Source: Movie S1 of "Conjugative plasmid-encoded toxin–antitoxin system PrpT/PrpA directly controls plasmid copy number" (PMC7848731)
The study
The authors examine a two-gene operon, prpA-prpT, on the conjugative plasmid pMBL6842 of the marine bacterium Pseudoalteromonas rubra. From sequence, prpT is a predicted ParE-type toxin and prpA its predicted antitoxin; the authors test what each gene does in cells and what the pair does for the plasmid.

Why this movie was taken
It is part of the basic test of prpT alone in its original host. P. rubra cells carry the plasmid pHGECm-prpT, from which prpT is overexpressed by adding 0.5 mM IPTG. One field of live cells is recorded over time by phase contrast microscopy. There is a single panel, with no fluorescent marker; cells appear dark with bright halos on a blue-grey background, and the black side bars are not part of the image. The legend says 0.5 mM IPTG for 2 h; it is not clear whether this is the induction before filming or includes it. No clock or scale bar is visible in the frames seen, and the frame interval is not given. Many of the file's frames are repeats.

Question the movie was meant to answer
What, if anything, happens to the appearance of individual cells over time when prpT is overexpressed?

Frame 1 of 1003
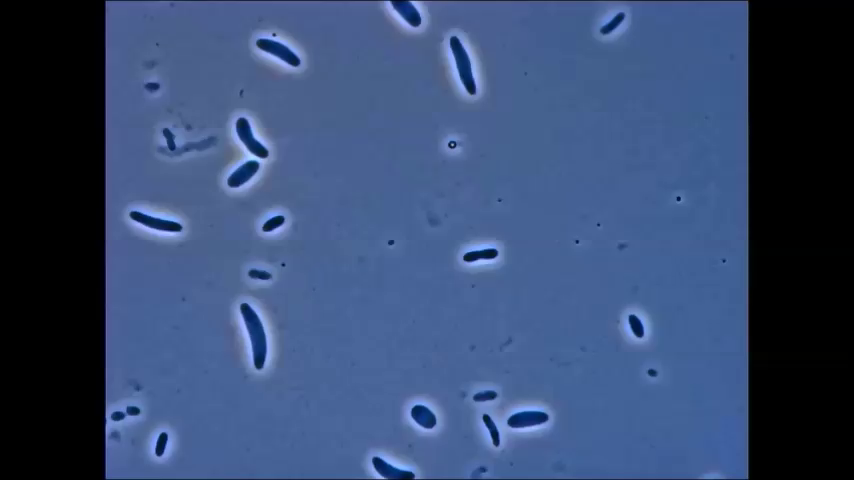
Each *Pseudoalteromonas rubra* cell is a Gram-negative rod whose thin peptidoglycan wall, between two membranes, holds its shape against turgor. It normally elongates, copies and separates its chromosome, then divides at mid-cell. The operon's predicted antitoxin, PrpA, would bind and neutralise PrpT; here IPTG drives extra PrpT from pHGECm-prpT without matching extra PrpA, so the toxin should outrun any antidote present. Several ParE toxins studied in other bacteria poison DNA gyrase, which damages DNA, triggers the SOS response and blocks division while growth continues. Whether PrpT does this cannot be read from phase contrast, but its consequences for cell length, width and integrity can.

Most cells are still intact now: they are phase-dark with sharp edges, meaning that they retain dense cytoplasm. They already differ widely in size. Some are short rods, a few of them narrowed near the middle as if dividing, while others are long, curved and thick, perhaps because division has lagged behind growth. One cell near the lower edge is a broad oval, paler at its centre, so its rod shape may be failing, although a tilted cell could look similar. Faint grey remnants among the cells may be earlier lysis. If induction preceded filming, this is not an untreated baseline.

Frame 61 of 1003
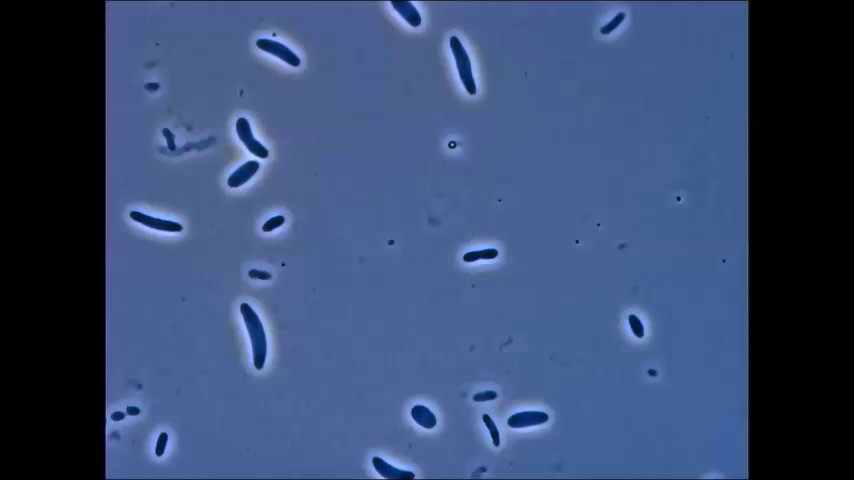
The cells have not visibly changed. None lengthens, widens, divides or lyses, the constricted rod near the middle of the field is no more deeply pinched, and the broad oval cell keeps its outline and slightly paler centre. All of the larger cells stay dark and sharply bounded, so their envelopes still hold in the cytoplasm. The rods also keep their positions and angles, so they are probably held against a surface, which means later changes of outline can be followed cell by cell.

This stillness says little yet about PrpT. Many frames in the file are repeats and the interval is unknown, so little real time may have passed. Growth or constriction could be continuing too slowly to see, or the toxin could already have stalled both.

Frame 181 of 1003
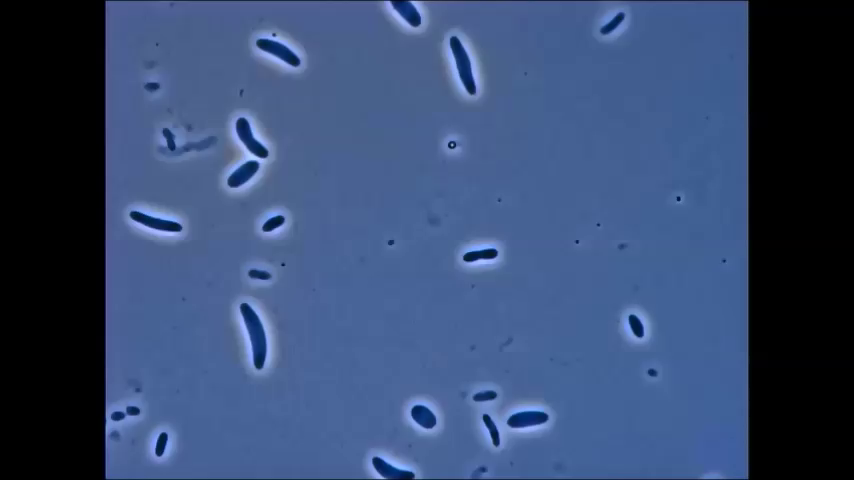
The cells still show no growth, division or lysis. The constricted rod is pinched to the same depth, the two rods meeting end to end in a V have neither lengthened nor separated, and the oval cell is no rounder. The large cells stay phase-dark, so if PrpT is accumulating, it has not yet breached their envelopes. The pale, irregular strand beside the small dark rod is also unchanged; if it is a lysed cell, it emptied before this stretch of the movie.

One earlier caution needs tightening: tilt would make a rod look shorter but not wider, and the oval cell is broader than neighbouring rods, so it has probably lost some control of its width. Whether PrpT caused that remains open, because the cell already had this shape at the start. With repeated frames and no clock, the stillness cannot distinguish arrested growth from very little elapsed time.

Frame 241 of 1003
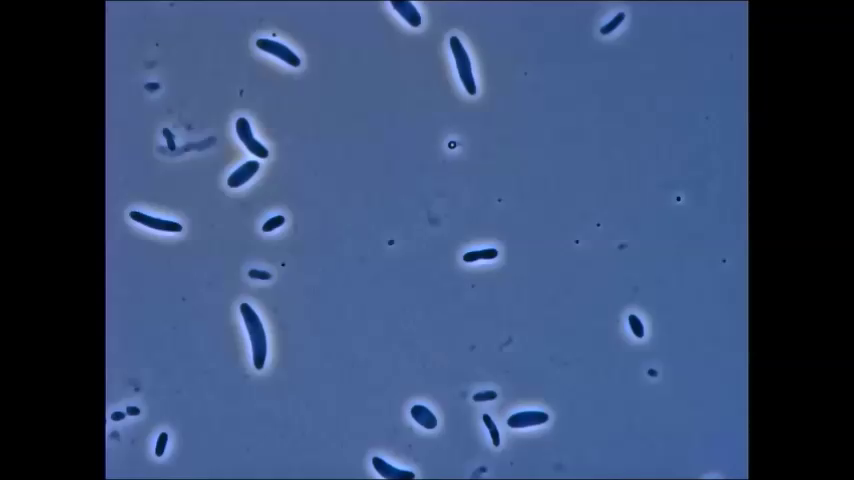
The broad oval cell is changing shape without getting bigger. Late in this interval it becomes about 7% longer and 6% narrower, mainly by moving one pole outward, while its projected area ends where it began. Its centre stays a little paler than its rim and its edge remains closed. No other cell changes size or outline, which argues against a shift in focus or magnification, although a slight roll of this one cell could contribute.

An outline that lengthens while it narrows is not simple swelling, which would widen the cell too. Probably one part of the wall has begun to yield, so that turgor redistributes the same contents. The change comes within a small part of the interval after a long static stretch, so ordinary elongation by new wall synthesis seems less likely.

No other cell visibly lengthens, divides or lyses, and the constricted rod is no more deeply pinched. Any response is therefore uneven between cells, perhaps because they differ in PrpT level or in prior damage. Whether PrpT drives the shape change remains a guess.

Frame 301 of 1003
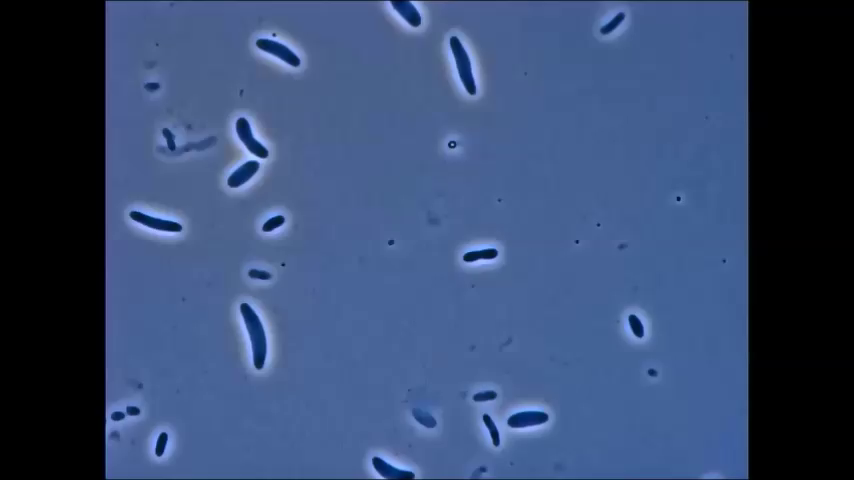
The broad oval cell has bulged and then lysed. Before it broke, its outline shortened slightly and one flank near one end pushed outward over several successive images, giving the cell a shoulder. The envelope then gave way at that shoulder between two images: dense cytoplasm spilled out as a grainy plume, about a third of the cell's phase density went in that single step, and more than half was gone a few images later. What remains is a narrower, grey ghost with a faint halo, still darkest toward the end away from the breach, with a few dark granules at the edge of the thinning plume.

The bulge at the future breach is the most telling evidence. It shows the envelope yielding locally while the rest of the cell still held its shape, as expected if turgor pushes through a weak spot in the wall; the narrowing afterwards fits a stretched wall relaxing once pressure is lost. It also makes the earlier lengthening look like the first sign of wall failure. PrpT may have led to wall weakening indirectly, but SOS-induced prophage lysis is another possibility, and one cell cannot decide.

The other cells stay dark and unchanged, so lysis is not synchronous. The ghost's likeness to the older grey remnants supports reading those as lysed cells.

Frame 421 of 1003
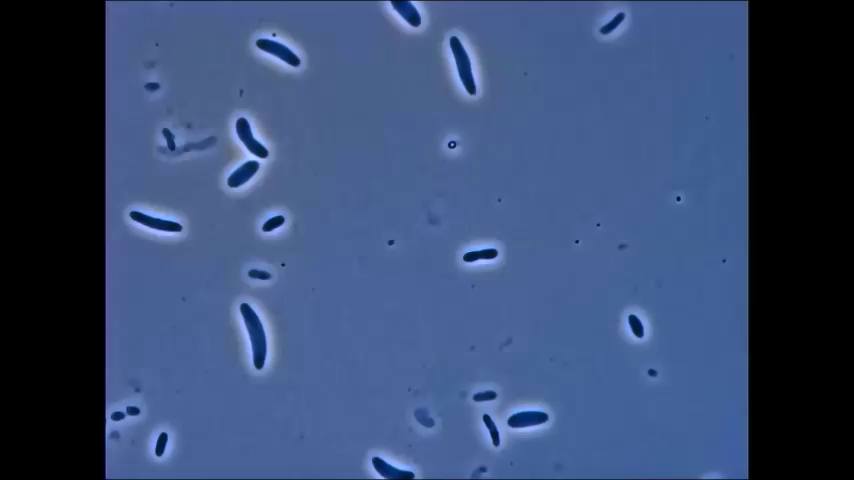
The lysed cell loses more of its contents, and its emptied envelope is slackening. The plume beside it disperses, as expected when released protein and other small contents diffuse away, but a few dark granules stay where it had been, so some of the spilled material is too large or too sticky to diffuse off. The ghost itself loses roughly another fifth of its remaining density, mostly early in the interval and most strongly at the end that had burst, and becomes bean-shaped, with an indentation on the flank that had faced the spill. Without turgor to hold the envelope out, the torn or weakened side has probably folded inward or retracted, although phase contrast cannot show the wall edges.

The ghost still keeps a compact, elongated form, so much of its wall and membrane probably remains joined. That favours a local failure over wholesale wall digestion, but does not exclude a phage lysis enzyme that opened one weak site.

The other cells stay phase-dark and neither visibly grow nor divide, and the constricted rod is no more deeply pinched. Lysis therefore remains one cell's event, with no sign that its released contents harmed its neighbours.

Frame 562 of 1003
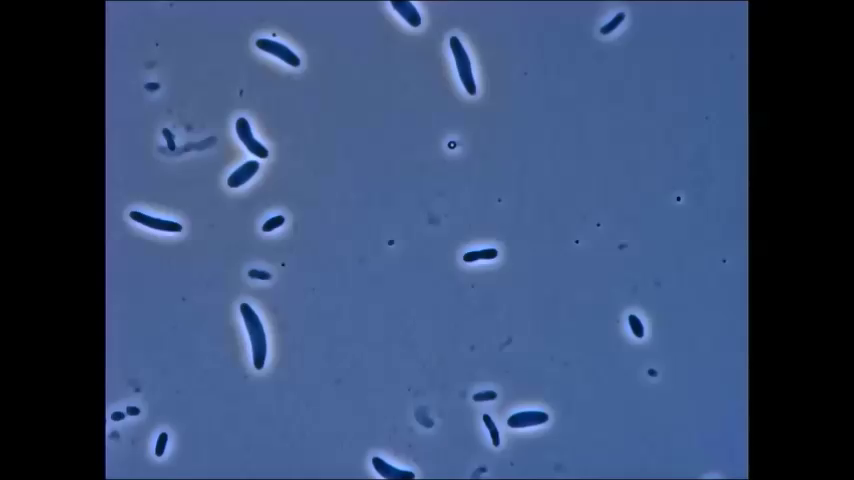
The lysed cell has almost stopped losing material. Its ghost keeps the bean shape and nearly the same total density throughout: the burst end pales only slightly and its boundary softens, while the far end stays the darkest part. The granules left by the plume also keep their places, although another particle drifts freely through the liquid nearby in small successive steps. The granules are therefore probably stuck to the surface, and the stillness of the ghost is not just a lack of new images.

The fast phase of emptying is over, then, and what remains inside is probably large or tethered: DNA, ribosomes or membrane-bound protein held within collapsed envelope. A shape that persists after pressure is lost is what a wall still mostly joined would give.

No other cell lyses, lengthens or divides, and the constricted rod keeps the same pinch. The intact cells' envelopes therefore still hold, and lysis remains limited to one cell.

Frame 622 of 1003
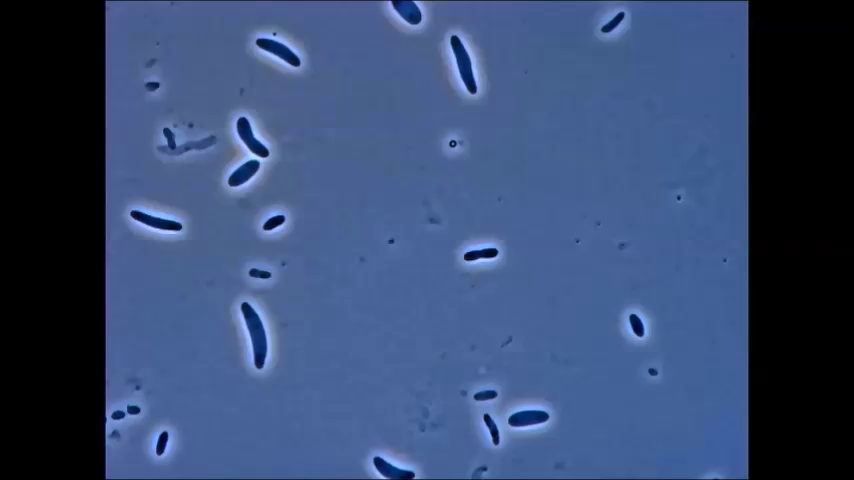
Two cells have changed across a break in the recording. At the start of this interval the whole field shifts slightly, focus changes and a drifting particle vanishes between neighbouring frames, so an unknown length of time is missing. On the far side of it, the lysed cell's bean-shaped ghost is gone and several faint, separate patches lie scattered around the same spot. They then stay almost unchanged. The breakup itself was not recorded and could have been sudden or gradual. The patches are probably membrane scraps or vesicles with clumped contents; the cell's own autolysins or a phage endolysin may have cut the wall further, although a thin, empty wall could persist unseen.

A second cell, cut off by the top edge of the field, has meanwhile swollen. Its visible part is about a fifth wider than before, its pole is blunter and its cytoplasm paler, but its edge is still closed and its halo bright. Other cells across the same break differ in width by only a few percent, so focus alone does not explain this. Widening with dilution fits water entering a cell whose wall is losing its grip on width.

The remaining cells neither lyse nor visibly grow, and the constricted rod is no more deeply pinched. Such complete disintegration means past lysis could be undercounted from visible ghosts.

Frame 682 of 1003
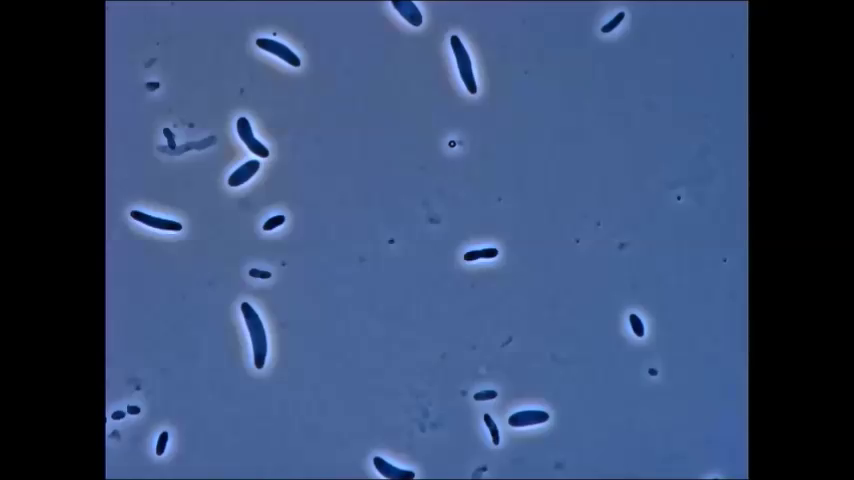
The swollen cell at the top edge is being reshaped while its envelope still holds. Over the later part of the interval its visible part narrows by nearly a tenth and its pole advances outward, so the blunt end becomes longer and more tapered; the cytoplasm is only slightly paler and the halo is nearly as bright. The first cell also lengthened and narrowed before it bulged and burst, so this may be the same kind of yielding wall, although most of this second cell lies outside the field.

The first cell's remains have almost stopped changing: the faint patches keep their places, with only slight differences in contrast. Membrane vesicles or scraps loose in liquid would jostle and drift apart, so these pieces are probably stuck to the surface or held by leftover wall or DNA.

The remaining cells still neither lyse, divide nor measurably lengthen, and the constricted rod is no more deeply pinched. That would fit a division block, but the recorded stretches may be too short for a normal division to show. The long cells show no elongation here, so any growth that produced their length preceded filming or is too slow to detect.

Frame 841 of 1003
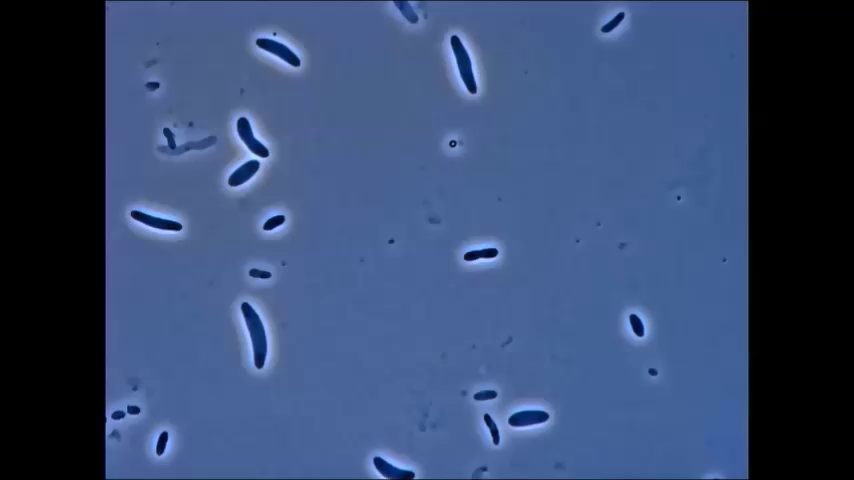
The second cell, at the top edge of the field, has lysed, and its breach is partly in view. It goes on narrowing at first with its contents still dense. Then a small smudge appears against one flank a short way behind the pole, a notch forms beside it, and material collects outside the envelope there, ending as separate dark fragments. From that moment the cell pales and narrows steadily, losing more than half of its phase density and of its halo, while its pole keeps a rounded outline.

The spill again comes from one flank near a pole, so both cells failed at a local site, and both had first widened or changed shape. The tempo differs: the first cell lost much of its content between two images, whereas this one leaks over many. A smaller hole, or one partly plugged by DNA or membrane, would do that; a second breach outside the field cannot be excluded. Like the first ghost, it narrows as it empties, which fits a stretched wall relaxing when turgor falls.

Lysis is therefore no longer one cell's event. PrpT-induced stress could weaken walls or induce a prophage in different cells at different times, but without an uninduced control neither is shown. The first cell's patches stay in place, and the other cells stay dark, with no visible growth or division.

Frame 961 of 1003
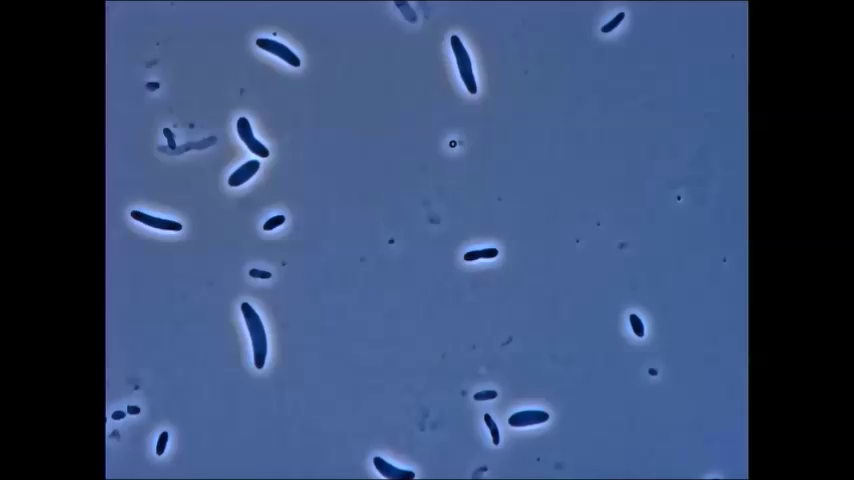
The second lysed cell is still emptying, but more and more slowly. Its visible end pales further to a grey ghost with little halo left, most of the loss coming early in the interval, and then nearly levels off. Its pole keeps a rounded outline and the fragments beside the leaking flank hold their places. A fast loss followed by a residue fits small contents escaping first while DNA, ribosomes and membrane-bound protein stay behind. The wall that shapes this pole seems to have survived lysis so far. The first cell also kept its form for a time before breaking up, so an intact outline now does not rule out later disintegration.

That first cell's patches remain in place with little change, as expected of attached debris.

The intact cells stay phase-dark, with no visible growth or division, and the constricted rod is no more deeply pinched. Several long cells as thick as the second cell was before it swelled are among these survivors, so neither length nor width by itself predicts bursting here. What the two lysed cells share is a change of shape shortly before they failed. Differences in PrpT level or wall damage could explain who survives, but neither is measured.

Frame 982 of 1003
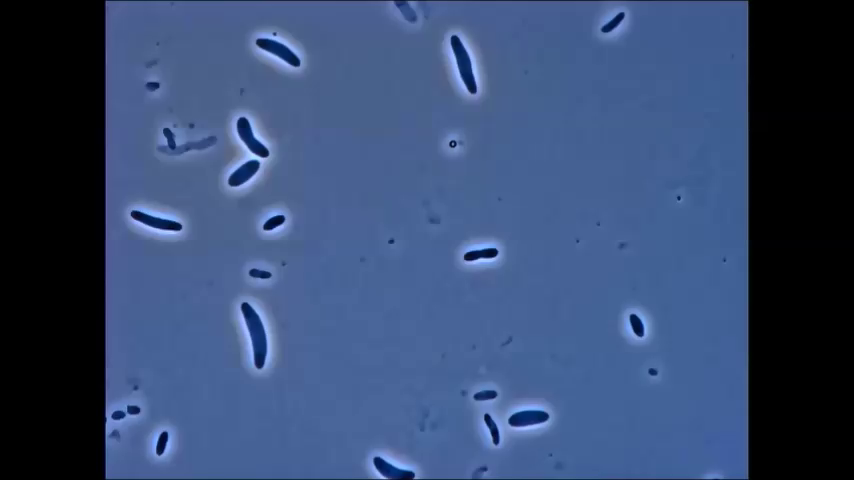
The cells did not visibly change in this short stretch. The second lysed cell stays a grey ghost with its pole still rounded and the fragments still beside its flank, so its leakage has stopped or fallen below detection. The first cell's faint patches hold their places, and the intact cells stay phase-dark without growing, dividing or bursting.

So near the end of the movie, the response remains one of scattered lysis: two cells changed shape, then opened on one flank near a pole and lost their contents at different times, one abruptly and one slowly, while the other cells kept their envelopes and the constricted rod never finished dividing. That pattern is compatible with PrpT stress pushing individual cells past a threshold. The local breaches point to the envelope as what finally fails, but the movie does not show whether DNA damage, a phage lysis enzyme or direct wall stress weakened it. The long cells were already long at the start, so this movie cannot show that PrpT made them so.

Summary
IPTG drives PrpT in *P. rubra* without matching extra PrpA, so the toxin should outrun its predicted antitoxin. In other bacteria, ParE toxins inhibit gyrase, leave double-strand DNA breaks and trigger the SOS response, and several cause filamentation [PMC11925232]; this movie cannot show whether PrpT does so. Times are frame numbers, because real intervals are unknown. The file joins two stretches with a jump of unknown length just after frame 561. Within each stretch, free particles drift in small successive steps, so each probably covers a short time, perhaps too short for growth or division to show. At frame 1 most cells were phase-dark and intact, and several were already long or broad. One broad oval cell became about 7% longer and 6% narrower from about 215 to 241, with no gain in area. It bulged on one flank from about 261 and burst there between 287 and 289, losing more than half of its density by 295. Its ghost slackened by 421, changed little to 561, and was scattered patches after the jump. Across the same jump a second cell, at the upper edge, became about a fifth wider and paler. It narrowed again from about 641, began to spill from one flank around 725–741, and emptied gradually to a ghost by about 900. The other cells neither visibly grew, divided nor lysed.

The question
The movie answers this partly. During PrpT induction, some cells change shape, open at one site on a flank, lose their contents and become pale ghosts, and one then disintegrates. The first lysis is clear at 287–301, preceded by the bulge; the second runs from about 725 to 901, with its spill in view although part of the cell lies outside the field. Most cells keep their appearance to the end. The long and broad shapes were present at frame 1, so the movie cannot show that PrpT produced them. Without an uninduced or empty-plasmid control, neither the shapes nor the lysis can be assigned to PrpT, and no mechanism is shown.

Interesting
1. The first cell bulged exactly where it then broke. A local wall defect under turgor would do this, as would an SOS-induced phage endolysin: in *P. aeruginosa*, such an enzyme causes explosive lysis, but there rods first turn round within seconds [PMC4834629]. This cell was oval and formed a one-sided shoulder instead. The bulge is clear; the cause is a guess. Rapid imaging with a wall label and an SOS reporter, plus prophage-deleted cells and osmotic support, could separate these routes.

2. The two cells emptied at different speeds: one largely between neighbouring images and within a few more, the other over about 180 frames, although both opened on one flank near a pole. Hole size, or plugging by DNA or membrane, may set the rate. Confidence is low, because the second cell is cropped. A cytoplasmic fluorescent protein with a DNA dye would show what leaves first and what stays.

3. Both lysed cells changed width before failing, while equally long and wide cells that kept their outline survived. A change of shape may predict bursting better than size does, but two cells are weak evidence, and the second one's swelling fell in the unrecorded gap. Tracking width, PrpT level (with a functional tagged protein) and survival time in hundreds of induced and control cells would test it.

